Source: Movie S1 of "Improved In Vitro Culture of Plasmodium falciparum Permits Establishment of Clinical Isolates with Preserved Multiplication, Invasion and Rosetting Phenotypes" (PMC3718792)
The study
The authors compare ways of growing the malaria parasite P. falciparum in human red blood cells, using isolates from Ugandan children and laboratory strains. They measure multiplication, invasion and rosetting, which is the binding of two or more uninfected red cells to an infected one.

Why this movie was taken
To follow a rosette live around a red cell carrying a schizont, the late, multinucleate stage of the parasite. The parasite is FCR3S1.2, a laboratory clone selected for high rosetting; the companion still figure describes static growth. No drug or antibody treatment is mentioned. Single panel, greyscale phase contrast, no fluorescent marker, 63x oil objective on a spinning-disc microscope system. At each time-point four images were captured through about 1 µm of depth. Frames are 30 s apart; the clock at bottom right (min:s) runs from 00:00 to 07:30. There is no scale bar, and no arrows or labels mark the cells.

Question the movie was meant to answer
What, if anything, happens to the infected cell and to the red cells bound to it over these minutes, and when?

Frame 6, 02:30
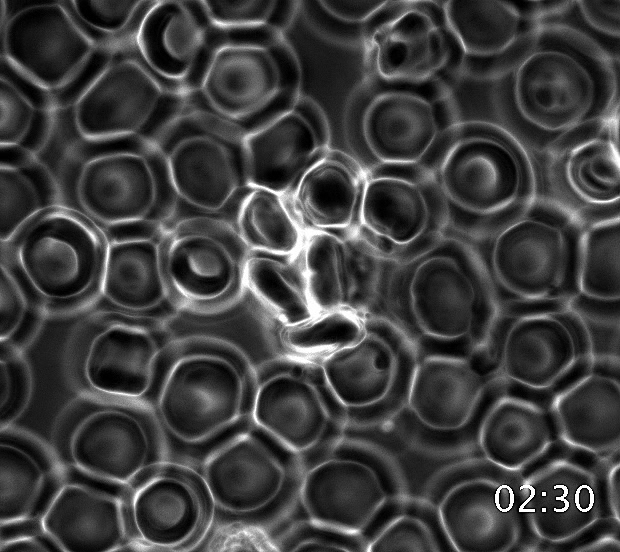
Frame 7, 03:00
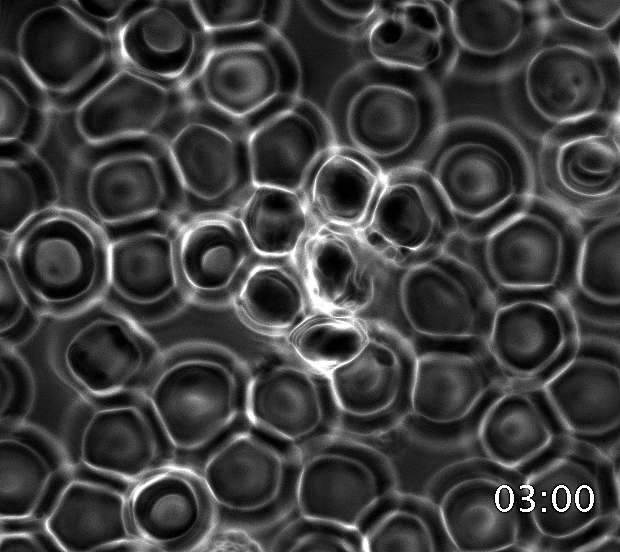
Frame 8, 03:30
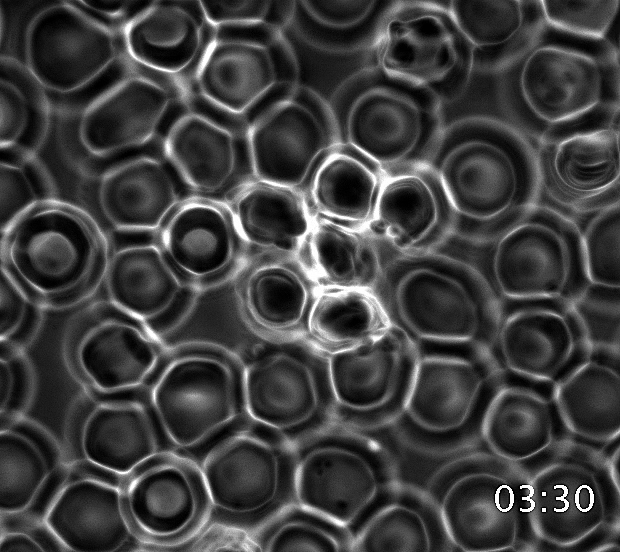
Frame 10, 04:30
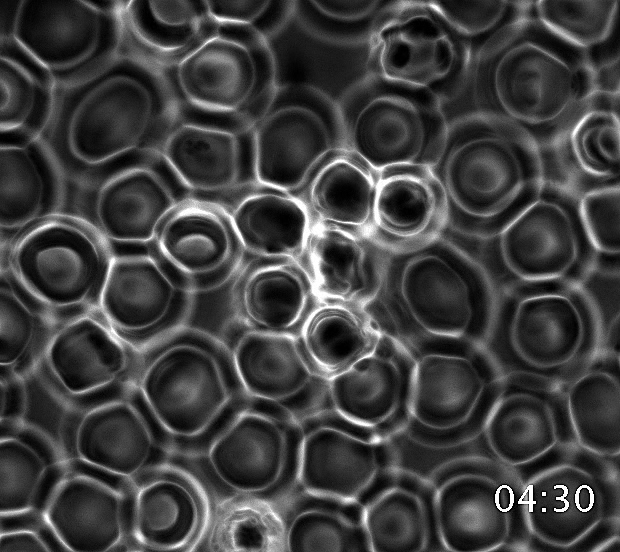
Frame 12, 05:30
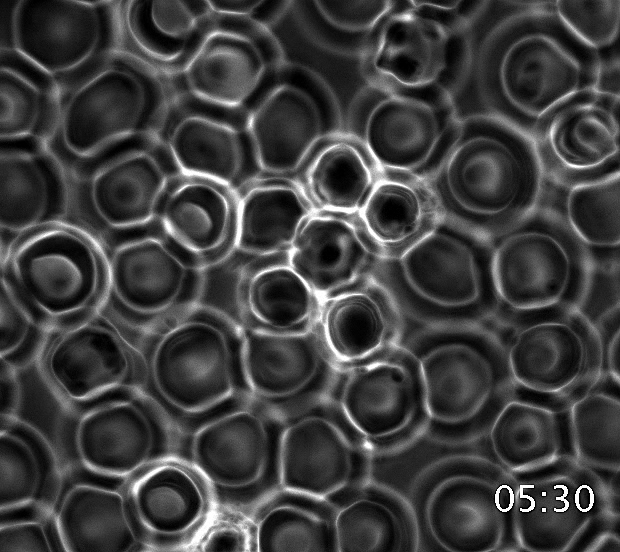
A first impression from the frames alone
Cells around the egress site become compact and dark almost together, and most stay so for minutes. Seen: by 02:30 the upper and right-hand cells are small, round and dark. By 03:00-03:30 the left, upper-left and lower cells also have dark interiors and strong rims, while most ordinary discs nearby stay wide, grey and dimpled. Four still look dark at 07:30, and the upper-left cell is then edge-on. Known: merozoite contact and entry can deform red cells and make them crenate for minutes. Inference: this could be a grouped response to merozoite contact, to several invasions within one rosette, or to released parasite contents. Tilt, or sitting higher above the coverslip, could give the same phase contrast, and the rosette cells started out upright.

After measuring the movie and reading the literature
Red cells round up after malaria parasites burst out
After one malaria-infected red cell burst, one flat neighbour shrank to a small, dark, round shape within about two and a half minutes, and three others looked small and dark too, most likely the known temporary rounding of red cells that parasites have attacked or entered.

No marker in this movie shows whether a merozoite entered any cell, cell height and volume are not recorded, and there is one rupture and no control movie. What follows concerns shape only.

The infected cell ruptures at 01:00. Of the five cells the first reader named, four become small and dark and remain so to 07:30; the upper-left one darkens but stays larger and ends edge-on. A before-and-after measurement is possible in only one. The right cell is a flat disc until 01:30, darkens and shrinks by 02:30, and from 03:30 occupies about 60% of its first outline. Both axes shrink, from 65-67 x 56-62 to 46-52 x 43-49 pixels in the last seven frames, and contours drawn on its bright rim agree. Left, upper and lower are small afterwards but began upright or overlapped, so 'almost together' cannot be tested.

Some evidence goes the other way. The lower cell becomes elongated again late in the movie, as a tilted disc would. Two pale-centred cells outside the rosette already have strong rims and smallish outlines before rupture. A disc carrying a merozoite-sized body never changes, so attachment alone is insufficient. Tilt and a higher seat therefore probably contribute to the group's appearance, although tilt does not explain a cell shrinking in both axes. All three tracked neighbours stay wide, which argues against a released soluble factor. Display brightness and sharpness are steady.

The best explanation is rounding of red cells attacked or entered by merozoites: about 75% for the right cell, 60% as the main cause in all four. Published imaging reports echinocytosis about half a minute after entry, lasting 5-10 minutes, and increased sphericity immediately upon invasion, with echinocytosis even when entry is blocked. The size ratio fits rounding at constant volume, but that uses textbook dimensions.

The source's Figure S2 marks the same five cells as invaded. The text read, covering later Results, Discussion and most Methods, does not mention compaction. Its Figure 4A shows invaded cells of another isolate that are not obviously rounded, and Figure S3 finds no invasion benefit from rosetting in this strain. The right cell looked like an unbound neighbour until 02:00. The central 'ghost' ends as a smooth, disc-like body and might be a recovered sixth cell, but Figure 4A shows that a ghost can also look broad and polygonal.

This is a known host-cell response, shown firmly in one cell and suggested in three. Volumetric imaging with a DNA label would decide which cells were entered and which merely tilted.

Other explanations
1. Tilt of upright rosette cells: about 10% as main cause overall; probable contributor for upper-left and lower. For: left, lower and upper-left start edge-on; upper-left ends edge-on; lower is 62 x 48 px in frame 16. Against for the right cell: both axes shrink (65-67 x 56-62 to 46-52 x 43-49, frames 10-16); tilt alone should spare one. Left is round throughout frames 7-16.
2. Higher seat or focus: about 15% as main cause; likely adds darkness. For: concentric fringes; 4-plane autofocus capture; strong rims on cup cells before rupture. Against: stable global sharpness; both edge and rim outlines of the right cell shrink by about 40%. Cell height could not be measured.
3. Soluble parasite contents: about 5%. Against: 3 of 3 tracked neighbours unchanged.
4. Merozoite attack without entry: not separable here, and included in the best explanation; echinocytosis also follows blocked entry.

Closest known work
Nearest: PMC8206130 (Geoghegan 2021, passages opened). Same: invaded cells lose surface and become more spherical at once, also with two merozoites; echinocytosis occurs even if entry is blocked. Differs: volumetric membrane imaging, no rosette.
PMC4344246 (Weiss 2015, passages opened). Same: onset about half a minute after entry, 5-10 min duration. Differs: stellate cells, no rosette.
PMC3610737 (Safeukui 2013, passages opened): ring-infected cells have lost a mean 9.6% of surface, hours later.
PMC3718792 (source, read in large part): same cells said to be invaded.
Left as new: only that several cells of one rosette may respond together, from one event. PMC10113305 and PMC6033891 seen in search only.

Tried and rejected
Global shift estimates were erratic, so no drift correction. The first tracker jumped from the touched disc to the dark lower cell, and many contours slipped to outer fringes; those controls were discarded. Field-wide contours in frame 16 failed for many cells. Rim contours failed on the control disc and slipped for lower in frames 14 and 16. 'Five compact cells' was narrowed to four, and 'almost together' dropped. Searches for a rosette-specific report found none.

